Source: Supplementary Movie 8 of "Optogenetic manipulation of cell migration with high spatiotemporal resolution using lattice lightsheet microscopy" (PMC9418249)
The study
The authors add a steerable Bessel beam to a lattice lightsheet microscope, so that light-sensitive proteins can be activated in a chosen part of a living cell while the whole cell is imaged in 3D.

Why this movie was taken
It tests local activation of a growth factor receptor. The cell (U2OS, the line given in the methods) expresses EGFR fused to CRY2olig, which clusters under blue light, and to three copies of the red fluorescent protein mApple. Grey signal shows where this fusion protein is. The 488 nm activating beam, applied at each step of the volume scan (a "Bessel fan"), was aimed at what the authors call the trailing edge; the cyan line marks the activation site. Imaging used 560 nm light. Single panel; each frame is a maximum intensity projection of a volume (XY' view). Volumes are 6 s apart; the printed clock runs from 0 to 12 min. Stimulation starts at stack 20 (2 min); earlier stacks are the unstimulated control. No scale bar. Bright spots outside the cell are not identified.

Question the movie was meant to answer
What, if anything, changes in the cell's shape, edges, position and EGFR signal after local activation, when, and where relative to the cyan line?

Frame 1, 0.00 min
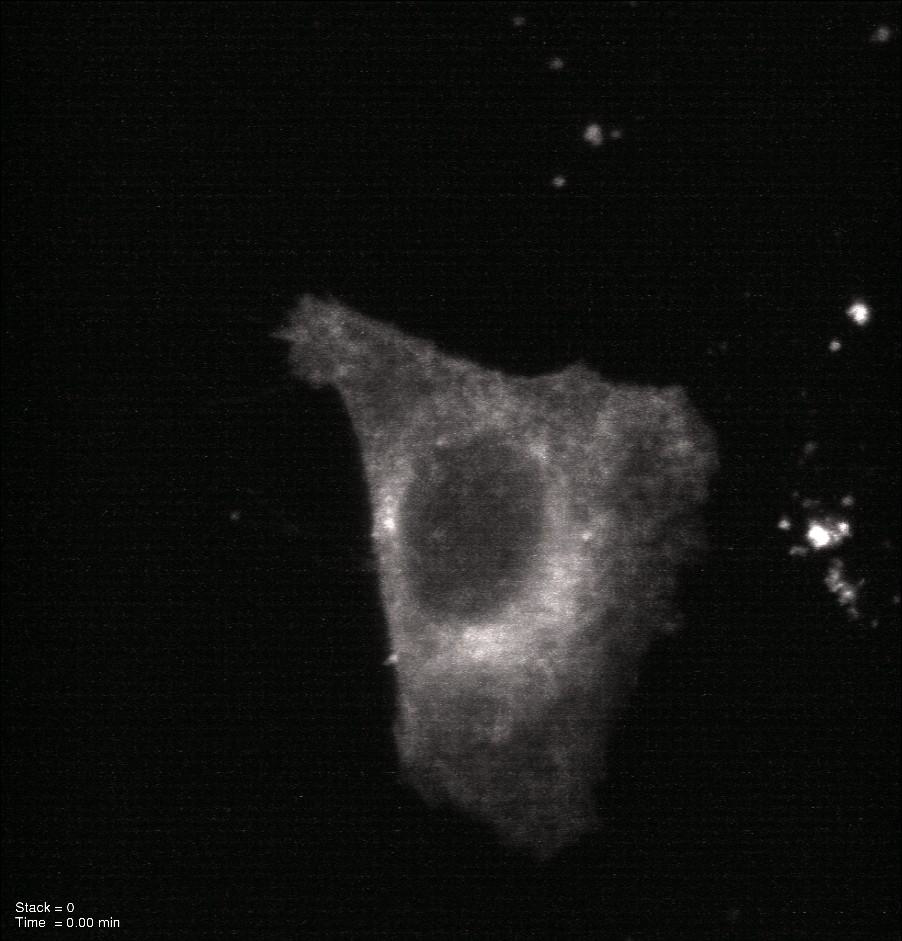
A single, spread U2OS cell rests in its unstimulated state, with its EGFR fusion dispersed rather than gathered by light. EGFR is a plasma membrane receptor kinase. Normally, EGF binding pairs receptors so they phosphorylate each other, signalling through Ras-ERK, PI3K and Rac to actin, and then being internalised. Here CRY2olig should replace ligand: blue light makes it oligomerise, crowding the attached receptors, while 560 nm imaging light should barely excite it. The experiment asks whether clustering receptors in one region makes that region protrude, or reshapes the whole cell.

The fusion lies as a fine haze across the thin lamella, as expected for membrane receptor, and is densest around the nucleus, probably in ER, Golgi and endosomes holding newly made or recycling protein. The nucleus excludes it; the weak signal there probably comes from membrane above and below, which the projection picks up. A few perinuclear puncta already exist, so later spots need not be light-induced clusters.

The cell has a narrow arm with a small spiky tip and broader, ragged lamellae on the far side of the nucleus and at the opposite end. Smooth, concave margins between them suggest tension between adhesions. One frame cannot show the direction of migration, and no activation line is present yet.

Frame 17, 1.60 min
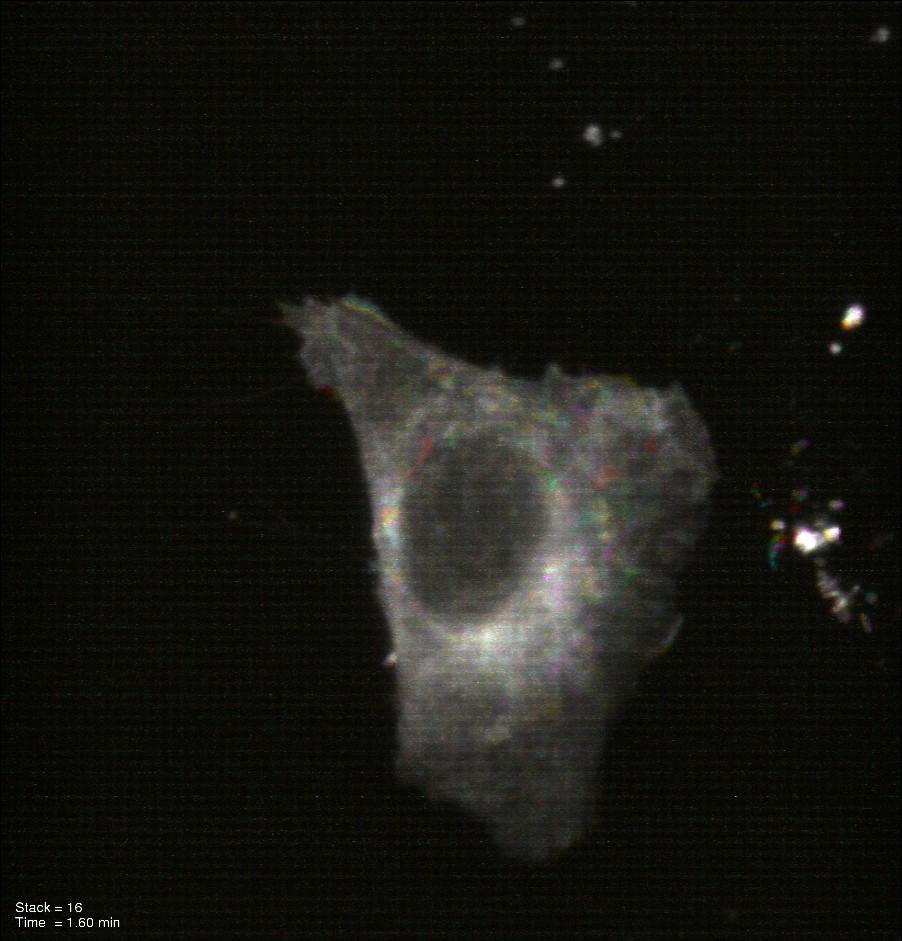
The cell remodels its edges before any activating light arrives, setting the baseline for the later test. It stays in place, with its nucleus and overall outline nearly unchanged, while separate margins rework themselves. On the side lamella, a narrow curved ridge of EGFR signal appears at the lower margin between about 0.8 and 1.1 min and persists. This is probably a ruffle, where actin lifts the edge and turns membrane edge-on; locally concentrated receptor is less likely. The arm tip becomes more pointed, its upper margin bulges slightly, and short spikes form on the edge between arm and lamella. The opposite end barely changes.

The perinuclear pool persists. Speckles around it change between volumes, consistent with vesicle traffic; each frame overlays about five successive volumes, so one moving vesicle can appear as a string of spots. No sustained, cell-wide clustering appears, as expected without blue light. Ruffles or puncta after 2 min will therefore count as responses only if they exceed this spontaneous activity, and this control is only two minutes long.

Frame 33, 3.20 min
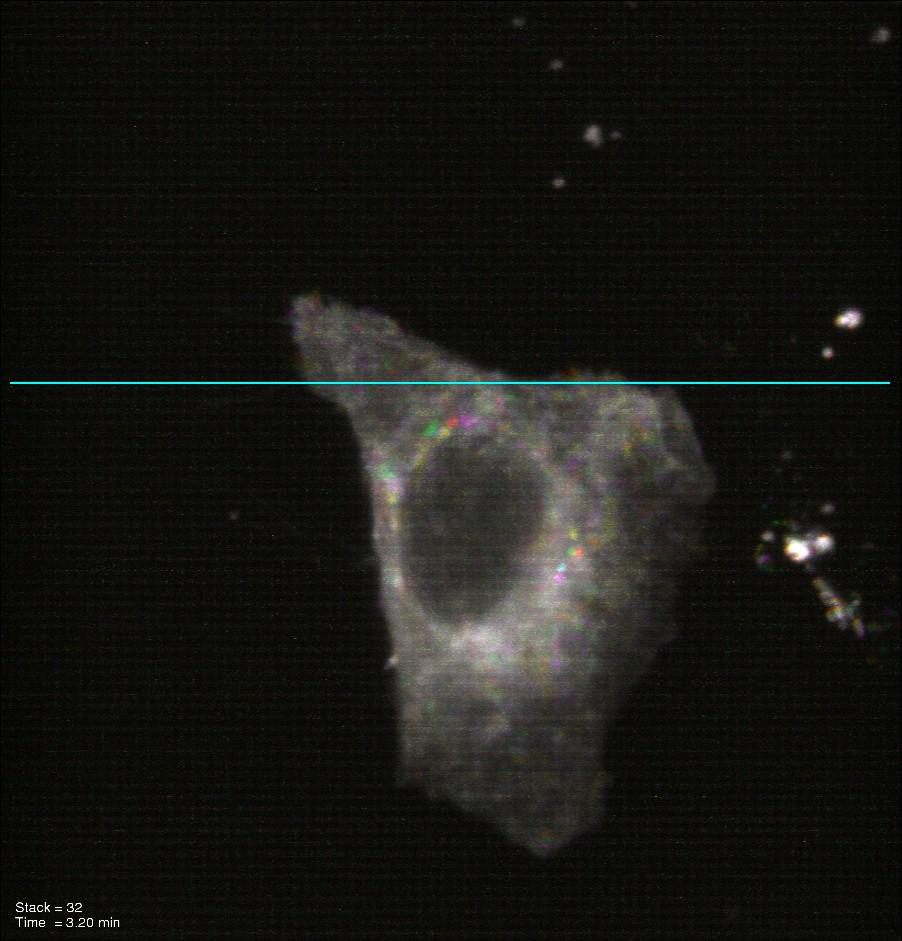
The cell enters the stimulated period without an obvious immediate shape response. The activation line, drawn from 2.0 min, crosses the base of the arm and the upper margin of the side lamella. Neither retracts or protrudes clearly beyond baseline activity: the arm's spiky tip becomes blunter and the short spikes on the margin flatten. Away from the line, the lower ruffle was already fading before the line appeared and is gone by about 2.0 to 2.4 min, so its loss probably reflects ordinary ruffle turnover. The opposite end becomes slightly more angular, while the nucleus stays in place.

The most suggestive change is internal. Compact, bright EGFR puncta become conspicuous and move along two sides of the nucleus, one near the line from about 2.5 min and one well away from it from about 3.0 min. Each string of spots is probably one or two carriers seen in successive volumes. They could be light-clustered receptor entering endosomes, but existing vesicles moving along microtubules are equally plausible, especially as a streak lay near the first site before stimulation. Receptor signalling itself is not visible here.

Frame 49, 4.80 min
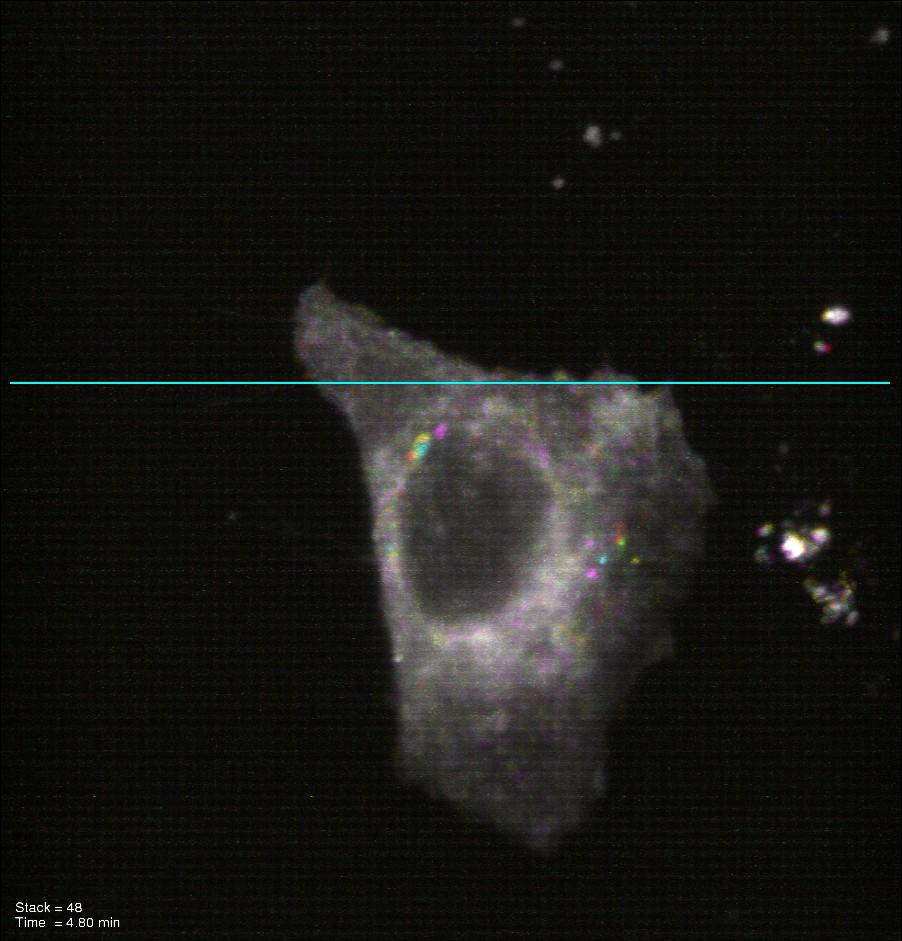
The cell still makes no large directed response almost three minutes after the line appeared, but its margins near the line stay active. The arm keeps its area to within a few percent while its blunt tip becomes a short point again. Small spikes rise from the side lamella where it crosses the line, most clearly from about 4.0 min. They could be a local response of actin to clustered EGFR, but similar spikes formed there before stimulation. The opposite end and nucleus hold their place.

The puncta now look more like moving vesicles than clusters fixed in the membrane. Far from the line, one bright carrier travels outward from the nucleus between about 3.2 and 3.9 min, over roughly two-thirds of the nucleus's width, then returns close to it by about 4.4 min before turning outward again toward the side lamella. Such reversal, within well under a minute, fits switching between kinesin and dynein on microtubules. Near the line, a punctum shifts along the nuclear rim toward the cell's smooth side. The movement does not reveal whether the cargo is light-clustered receptor, and one carrier at each site is no sign of widespread clustering.

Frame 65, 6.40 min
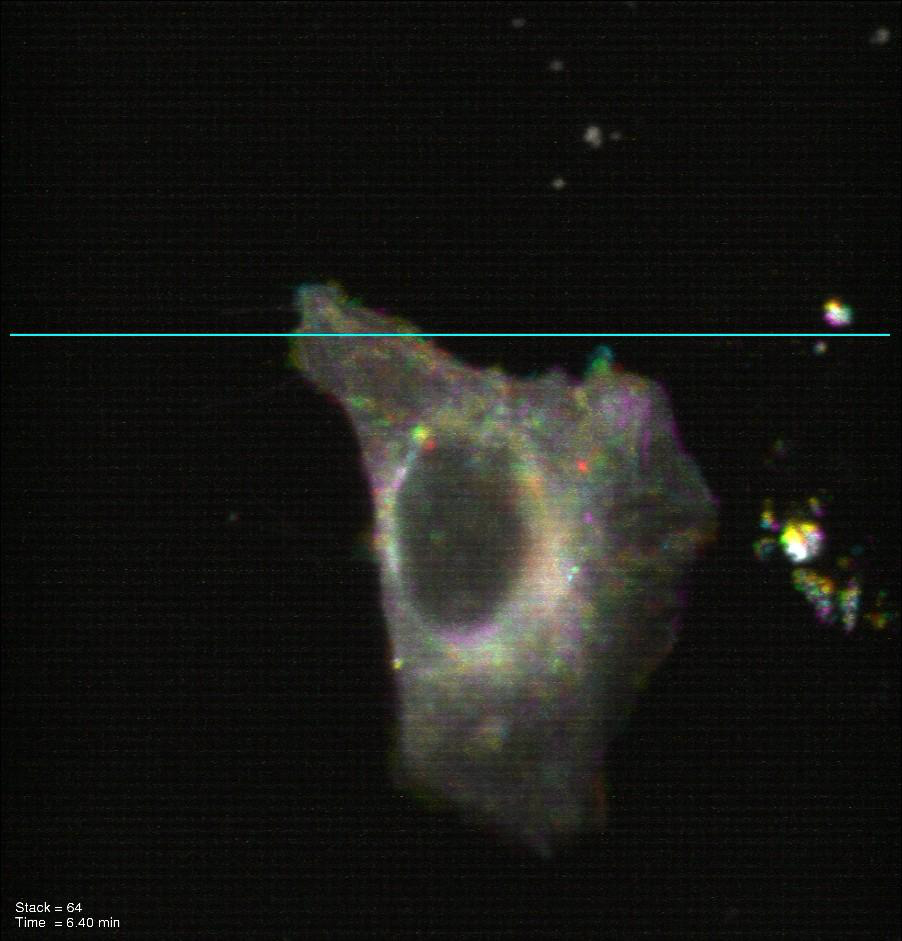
The cell largely keeps its outline until 6.0 min, then changes visibly as the activation line moves from the arm's base to the arm itself at 6.1 min. The time step lengthens too: the study's long recording of this same cell (Supplementary Movie 9) labels the same volumes 1 min apart from here, so the printed clock now runs ten times slow and 6.4 min is about 4 min at the new site. That recording also counts activation from this point, leaving it uncertain how much light the earlier site received.

The side lamella first sharpens into an outer corner, with fine ridges inside that are probably membrane folds or tension lines. By 6.1 min its upper margin carries a new bump; by 6.4 min its upper corner is rounder. The arm has not grown yet, but EGFR signal within it begins to rise, by about 15%. The nucleus narrows by about 7%, as perinuclear signal encroaches on the side facing the lamella. With a minute between volumes, these changes follow the move but need not be caused by it.

The carrier far from the line pauses beside the nucleus from about 5.2 to 6.0 min; afterwards positions are too far apart in time to track with confidence. No clustering concentrates along the line.

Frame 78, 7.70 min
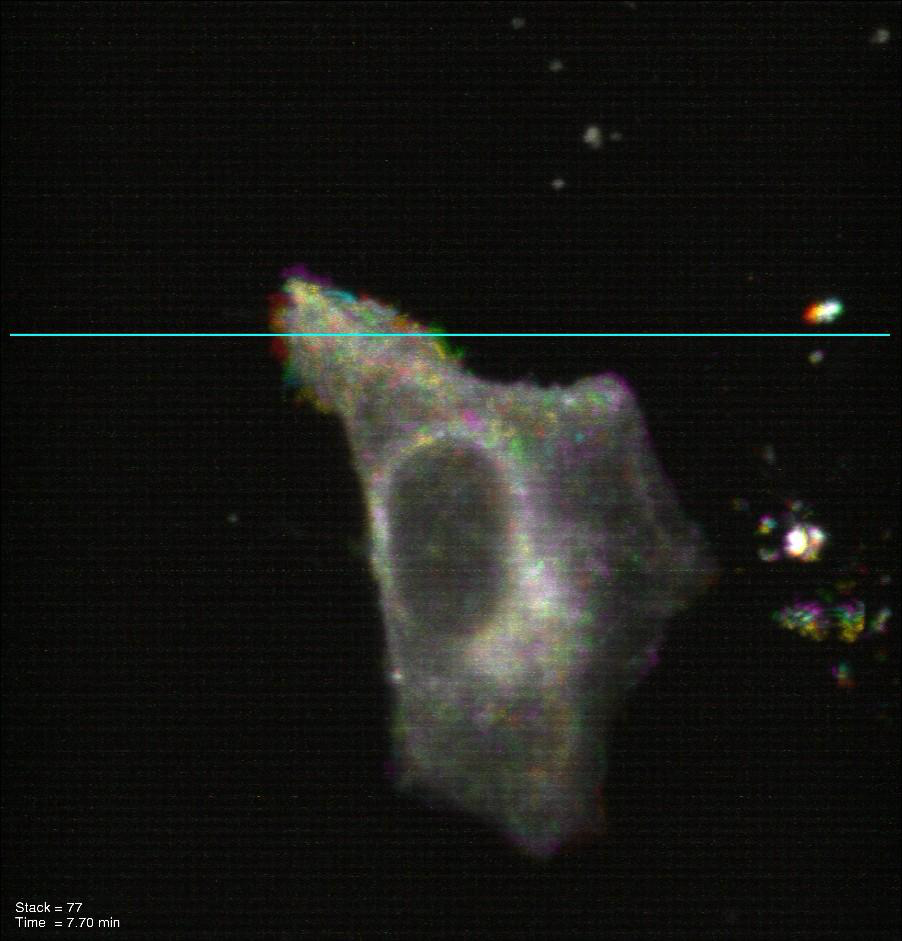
The arm crossed by the activation line becomes the cell's most active protrusive region. A ruffle appears along its upper margin by about 6.8 min and is scalloped by 7.3 min, some 8 and 13 min after the line moved here, since volumes are about a minute apart. The tip advances and widens on both sides, and the arm's area grows by about a quarter. This exceeds the earlier ruffling and fits clustered EGFR driving Rac and Arp2/3-dependent actin growth. The lag of several minutes suggests feedback or new adhesion as well as direct signalling, though receptor activity is unseen. Because the earlier record covers only six minutes, slow spontaneous protrusion remains possible.

EGFR signal in the arm rises by roughly three-quarters, as haze and folds rather than stable clusters. Thickness alone should add little to a maximum projection, so folded membrane, arriving carriers or receptor recruitment are better explanations.

The side lamella meanwhile loses its upper spikes by 7.5 min; it has lost about a fifth of its area and dims, and its outer margin turns concave above a sharper corner. The nucleus shifts slightly toward the cell's smooth side. Together these suggest redistributed tension, perhaps early repolarisation, but the opposite end holds its place, so the whole cell is not yet migrating.

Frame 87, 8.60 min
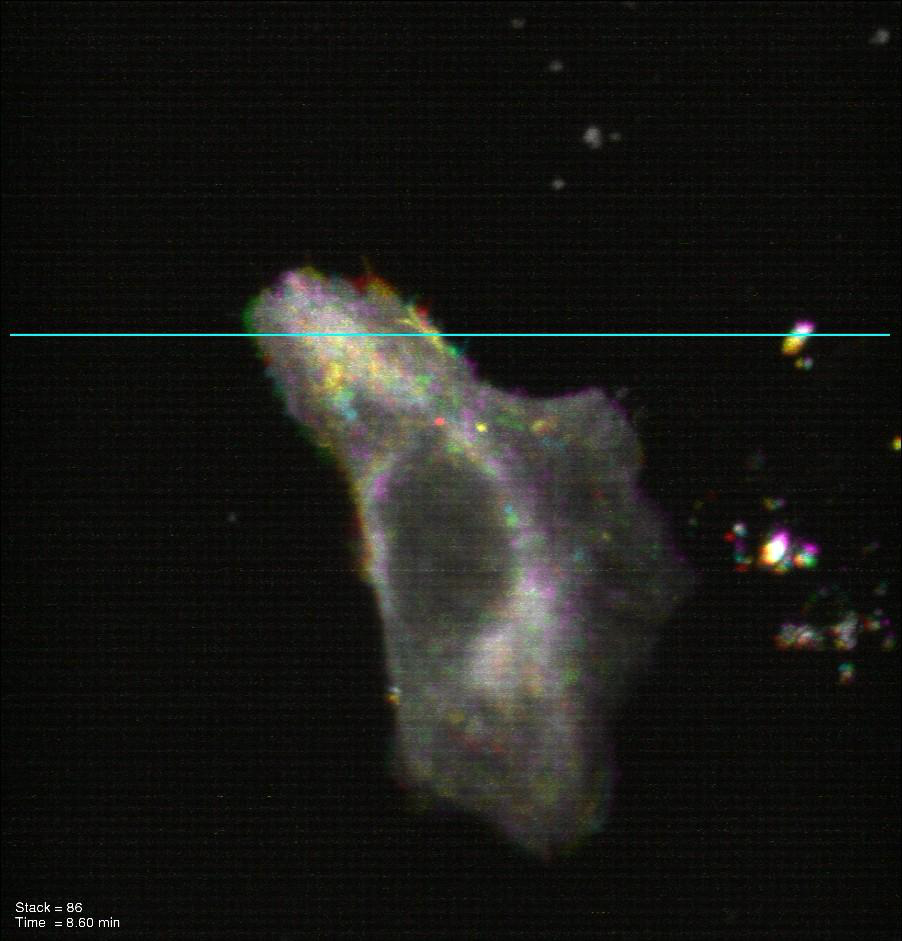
The arm under the activation line is turning from a pointed extension into a broad, rounded lamella, as expected if actin is pushing its membrane outward. About 18 to 26 min after the line moved here, it advances at the tip and along the margin on the cell's smooth side, clearly by printed 8.0 min; by 8.6 min its ruffled opposite margin bears fine, filopodia-like spikes. The arm's area grows by almost another third. This sustained, local growth strengthens the case for light-driven EGFR signalling to Rac and actin, without proving it.

The side lamella draws in meanwhile. Its outer corner retreats from about 8.0 min, and its upper corner pulls back by 8.6 min, leaving faint specks outside, possibly retraction fibres. The nucleus and smooth margin shift sideways, away from the side lamella, but the opposite end holds. The cell may be repolarising, with the arm, part of the presumed rear, becoming a front.

EGFR signal in the arm is still rising but more slowly, to about twice its starting level, as it dims in the side lamella. This local contrast may reflect folded membrane or traffic into the arm as much as recruitment at the line. Bright puncta return along the nucleus from 8.0 min and appear at the arm's base by 8.6 min, consistent with vesicle traffic.

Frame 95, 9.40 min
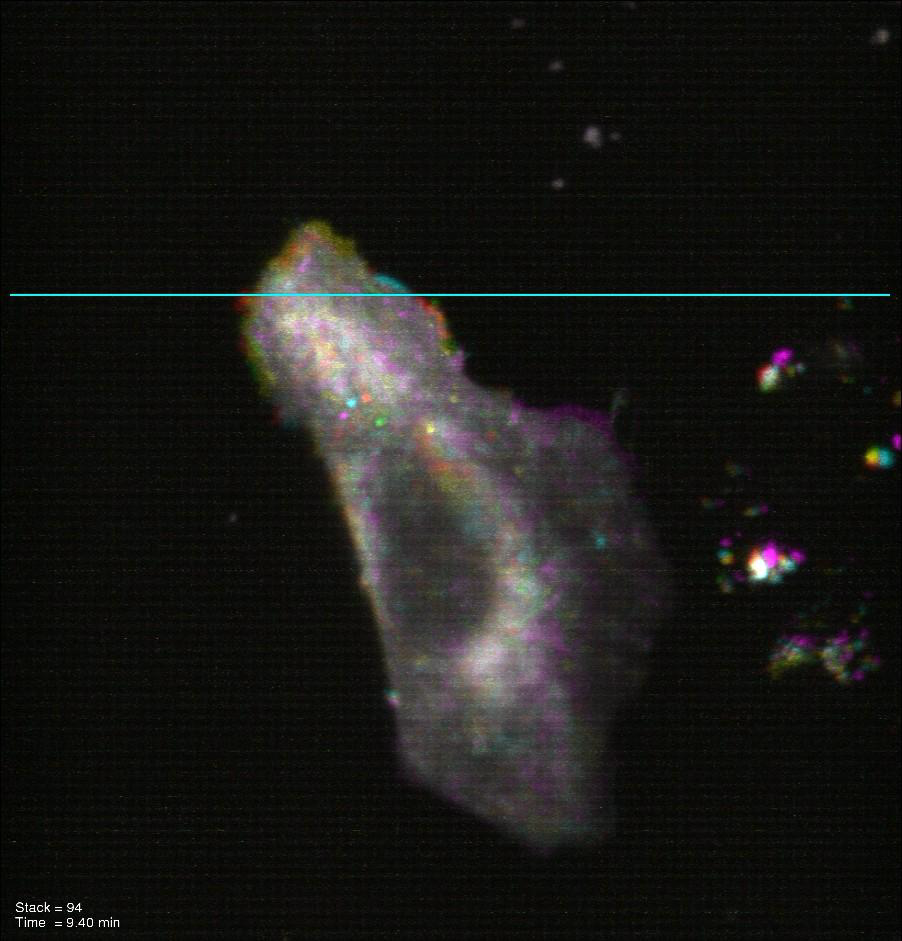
The arm extends further along its own axis, adding a pointed front to the lamella, as expected if actin growth there continues. A small spike rises at its tip by 8.9–9.0 min, before the activation line shifts outward at 9.1 min, half an hour after its previous move in real time. By 9.1 min a broader fringe extends beyond it, then nearly stalls. This step is larger than its neighbours, and nearby debris jumps as well, suggesting an acquisition pause, so the fringe may have grown unseen and cannot be credited to the new site. Afterward the ruffled margin bulges by turns near the line and just nearer the nucleus.

The side lamella continues to withdraw: its outer corner rounds and pulls in, its upper margin lowers, and a thin strand left outside is probably a retraction fibre. The nucleus is about a fifth narrower than before activation and tilts toward the arm's axis. The opposite end barely moves, and the cell is now about 13% longer, so it is elongating and repolarising more than translocating.

A bright punctum, probably one vesicle overlaid at successive times, crosses the arm's base toward the smooth margin, then lingers from about 9.0 min. Its small steps from minute to minute imply long pauses if it moves on microtubules. EGFR haze fills the arm without clustering along the line.

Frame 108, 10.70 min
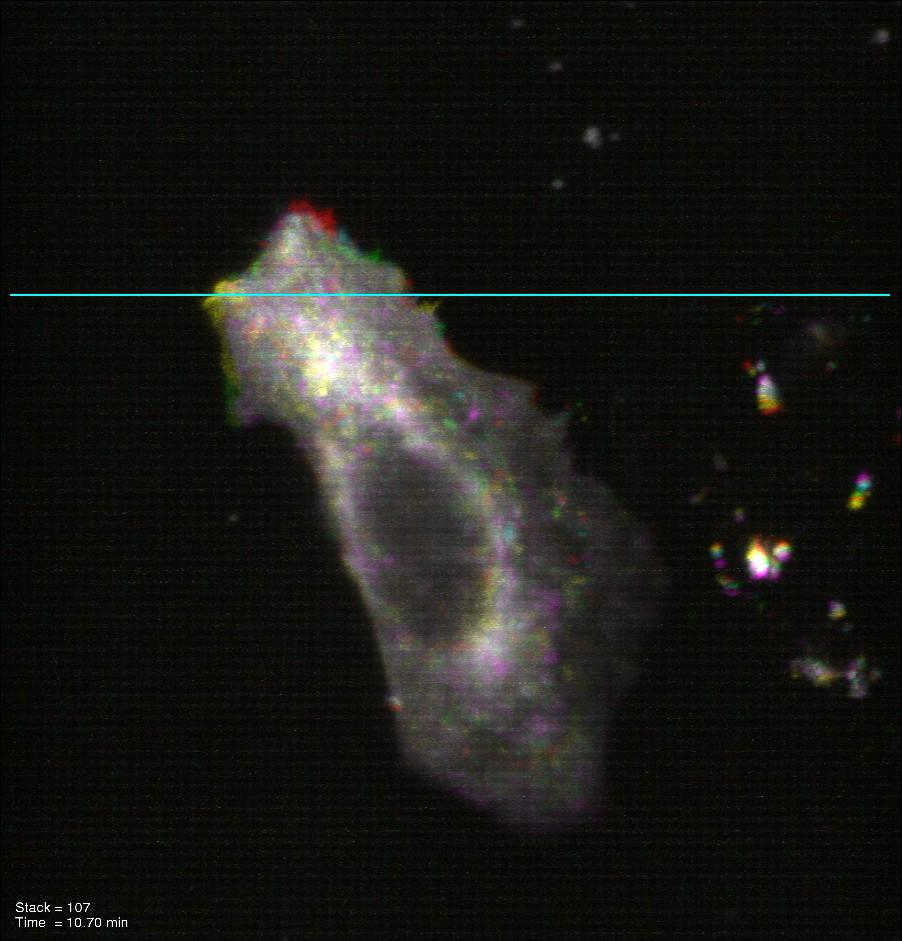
The cell now spreads its arm sideways as well as forward, consistent with actin-driven growth of a broad leading lamella. On the smooth side, growth starts near the arm's base by about 9.6–9.8 min and reaches the activation line by about 10.0–10.3 min, several minutes later in real time, ending in a sharp corner on it. The line stays put, so this growth, unlike the earlier fringe, does not coincide with a move. The tip advances more modestly, and the ruffled margin fills out toward the nucleus, well beyond the line. Growth is therefore regional rather than confined to the illuminated strip.

The side lamella's upper corner withdraws, leaving a spike, and the opposite end retreats from about 10.0–10.3 min, the first hint of movement toward the arm. The nucleus stays narrow and becomes more elongated, from about 1.6 to 1.8 times as long as wide, and remains tilted along the arm, as if aligning with the new axis.

EGFR signal per area between nucleus and front has levelled off at about twice the starting value, while the bright region spreads with the growing front. Small puncta look widespread mainly because volumes a minute apart are overlaid; single volumes hold no clear excess. Neither pattern indicates clustering along the line.

